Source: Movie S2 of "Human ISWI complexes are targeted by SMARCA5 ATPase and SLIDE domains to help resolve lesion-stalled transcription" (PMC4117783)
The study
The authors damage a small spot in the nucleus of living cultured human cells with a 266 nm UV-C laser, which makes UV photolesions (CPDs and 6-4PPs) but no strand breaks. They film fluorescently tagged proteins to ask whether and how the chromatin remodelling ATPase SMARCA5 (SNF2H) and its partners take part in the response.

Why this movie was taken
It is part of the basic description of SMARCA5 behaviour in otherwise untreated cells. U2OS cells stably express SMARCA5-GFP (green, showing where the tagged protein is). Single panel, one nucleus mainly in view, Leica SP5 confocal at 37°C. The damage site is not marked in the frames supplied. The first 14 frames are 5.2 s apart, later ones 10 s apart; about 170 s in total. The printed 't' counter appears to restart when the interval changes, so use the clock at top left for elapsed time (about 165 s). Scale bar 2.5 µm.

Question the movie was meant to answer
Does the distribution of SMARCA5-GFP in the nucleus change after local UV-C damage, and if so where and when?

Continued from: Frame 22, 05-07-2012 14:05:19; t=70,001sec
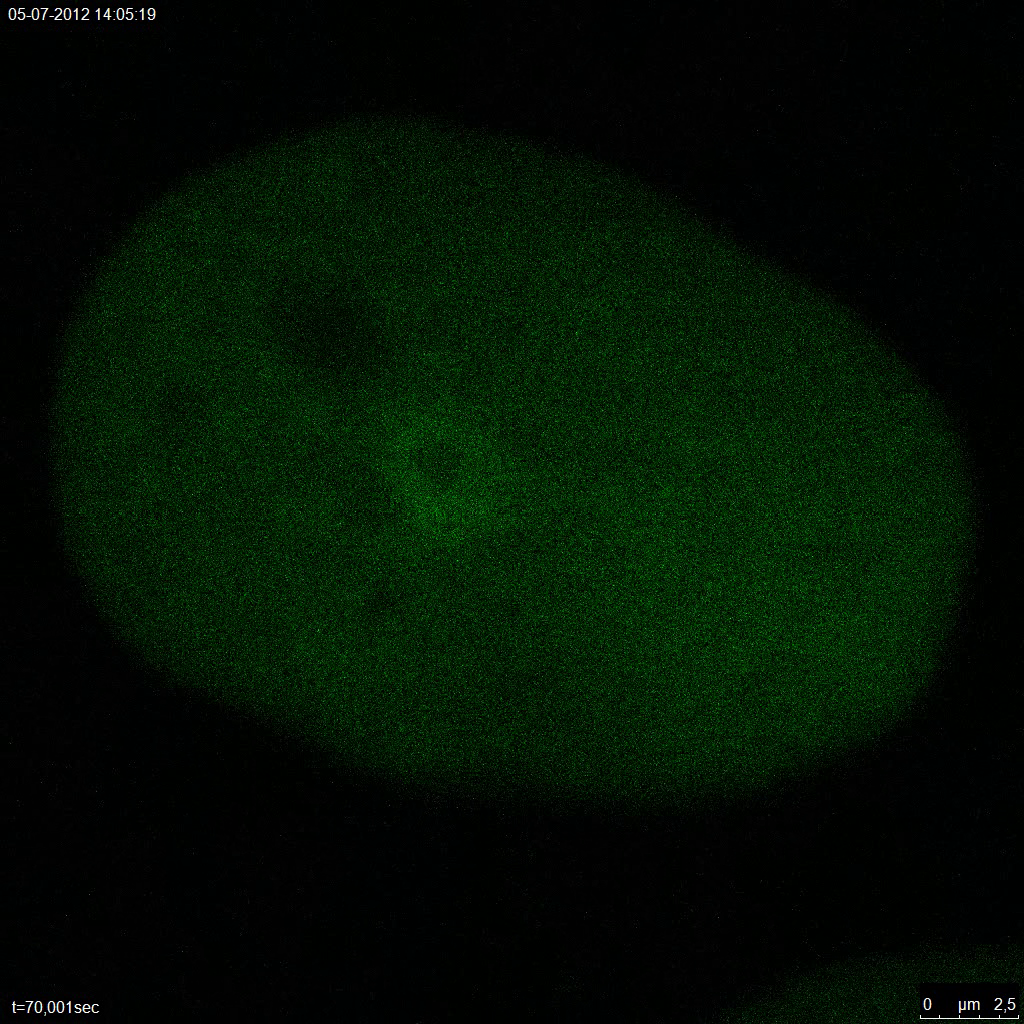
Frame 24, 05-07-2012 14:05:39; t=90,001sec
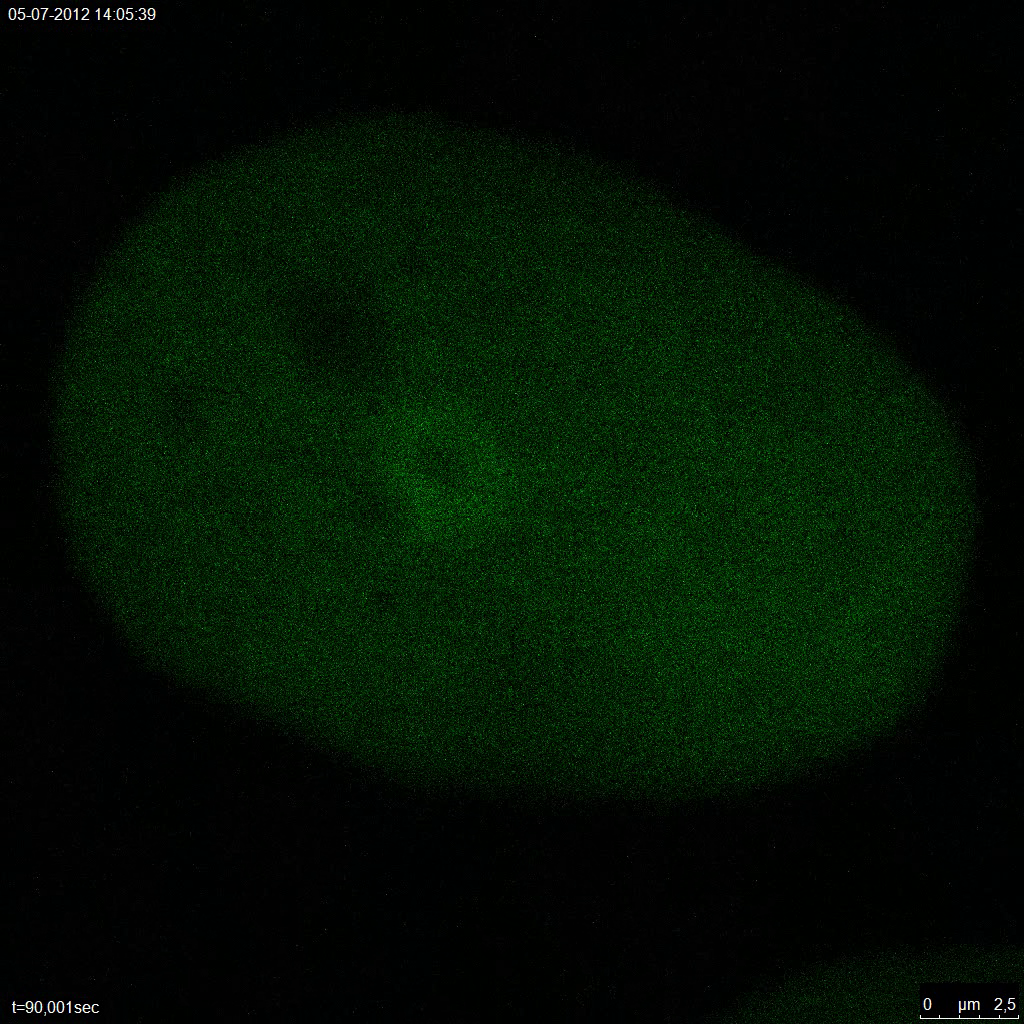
SMARCA5 keeps the same ring of binding to the end of this interval, about 140 seconds after the probable laser shot. The rim is still about 3.5 µm across and about 45% richer than before damage, and the core, roughly 1 µm wide, stays close to its pre-damage level. The core looks fainter or clearer from one image to the next, but these changes are within the noise.

SMARCA5 has therefore responded in overlapping phases. It was captured across a small patch within seconds; the surrounding chromatin then gained protein for about 90 seconds, fast at first and then slowly; and over about the same time the core lost its early excess. The stable rim suggests a lasting difference in binding between core and flank, which may let SMARCA5 remodel nucleosomes around the damage. The movie shows where the protein accumulates, not whether it remodels or aids repair there; testing that would require an ATPase-dead mutant or depletion.

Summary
SMARCA5 is the ATPase motor of ISWI remodellers, which slide and space nucleosomes. Other work shows that SNF2H samples chromatin by brief binding (PMC4041463), so it can be redeployed without new synthesis. From clock 14:02:54 to 14:03:10, SMARCA5-GFP was spread through the nucleoplasm and low in a probable nucleolus. By 14:03:17 it had begun to gather in one patch of chromatin about 2 µm across, so the UV-C laser probably fired around 14:03:10 or in the seconds after. Diffusing molecules were probably captured there by longer or more frequent binding. The centre rose first, by almost 20%, and stopped. The surrounding chromatin went on gaining, to about 40% above its pre-damage level by 14:03:58, when a ring was recognisable, and about 45% by 14:04:49. Meanwhile the core lost its early excess. The ring, about 3.5 µm across with a core of roughly 1 µm, then persisted to the last frame shown, 14:05:39. Most SMARCA5 stayed in the nucleoplasm throughout; the excess reached only about 1.7% of the nuclear signal in this optical section. The lasting ring probably reflects continual exchange at sites with different binding, although exchange was not measured.

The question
Yes: the distribution of SMARCA5-GFP changes, and the movie shows this clearly for one nucleus. The protein is even at 14:02:54, enriched in a single interior patch from 14:03:17, and arranged as a rim around a weaker core at 14:03:58, 14:04:49 and 14:05:39. Accumulation is visible within seconds of the probable shot. A little under 40% of the final excess is there about 10 seconds after the patch first appears and about three quarters after 40 seconds, and it levels off by about 90 seconds. A weaker centre can be detected from about 14:03:27 and becomes a clear ring by about 40 seconds. The link to UV-C damage is only partly answered, because neither the laser pulse nor the lesions are marked in the frames; location and timing are inferred. The same study's CSB movie, with the same sequence of restarts, shows a spot appearing at the same step, which supports the inference. The movie does not show what recruits SMARCA5, whether it remodels nucleosomes there, or when it leaves.

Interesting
First, the core is enriched early and then falls to about its pre-damage level by roughly 90 seconds, staying well above the probable nucleolus. SMARCA5 may lose its extra binding in the most damaged chromatin without being excluded. I am sure of the ring and fairly sure of the core's slow loss, but unsure of its cause. Residual UV bleaching of GFP is unlikely, because the core is above baseline from the first image in which the patch appears. CSB stays centre-filled in its own movie, in a different cell line, so the hollow centre may be specific to SMARCA5. Co-imaging CSB or XPC with SMARCA5 in one cell, varying the UV dose, and comparing an ATPase-dead mutant and free GFP would test this.

Second, the enriched zone widens from about 2 to 3.2 µm within 40 seconds and then more slowly to 3.5 µm. Damaged chromatin may expand, a signal may spread into flanking chromatin, or weak outer binding may simply become detectable. In other work, photoactivated histone H2A tracks expand within a minute of 266 nm UV-C, and less so without PARP1 or ALC1 (PMC9376112). Confidence in the widening is good, in its cause low. Photoactivated histone beside SMARCA5, with and without PARP inhibition, could separate these.

Third, how SMARCA5 is held for minutes is open. In other work, HBO1 promotes accumulation of SNF2H and ACF1 at CPD sites (PMC5520108), and PARP1 reaches UV-C damage in seconds but declines over several minutes (PMC9376112). No decline of SMARCA5 is seen here, but the movie is short. Longer imaging with HBO1 depletion, PARP inhibition or transcription inhibition would help.

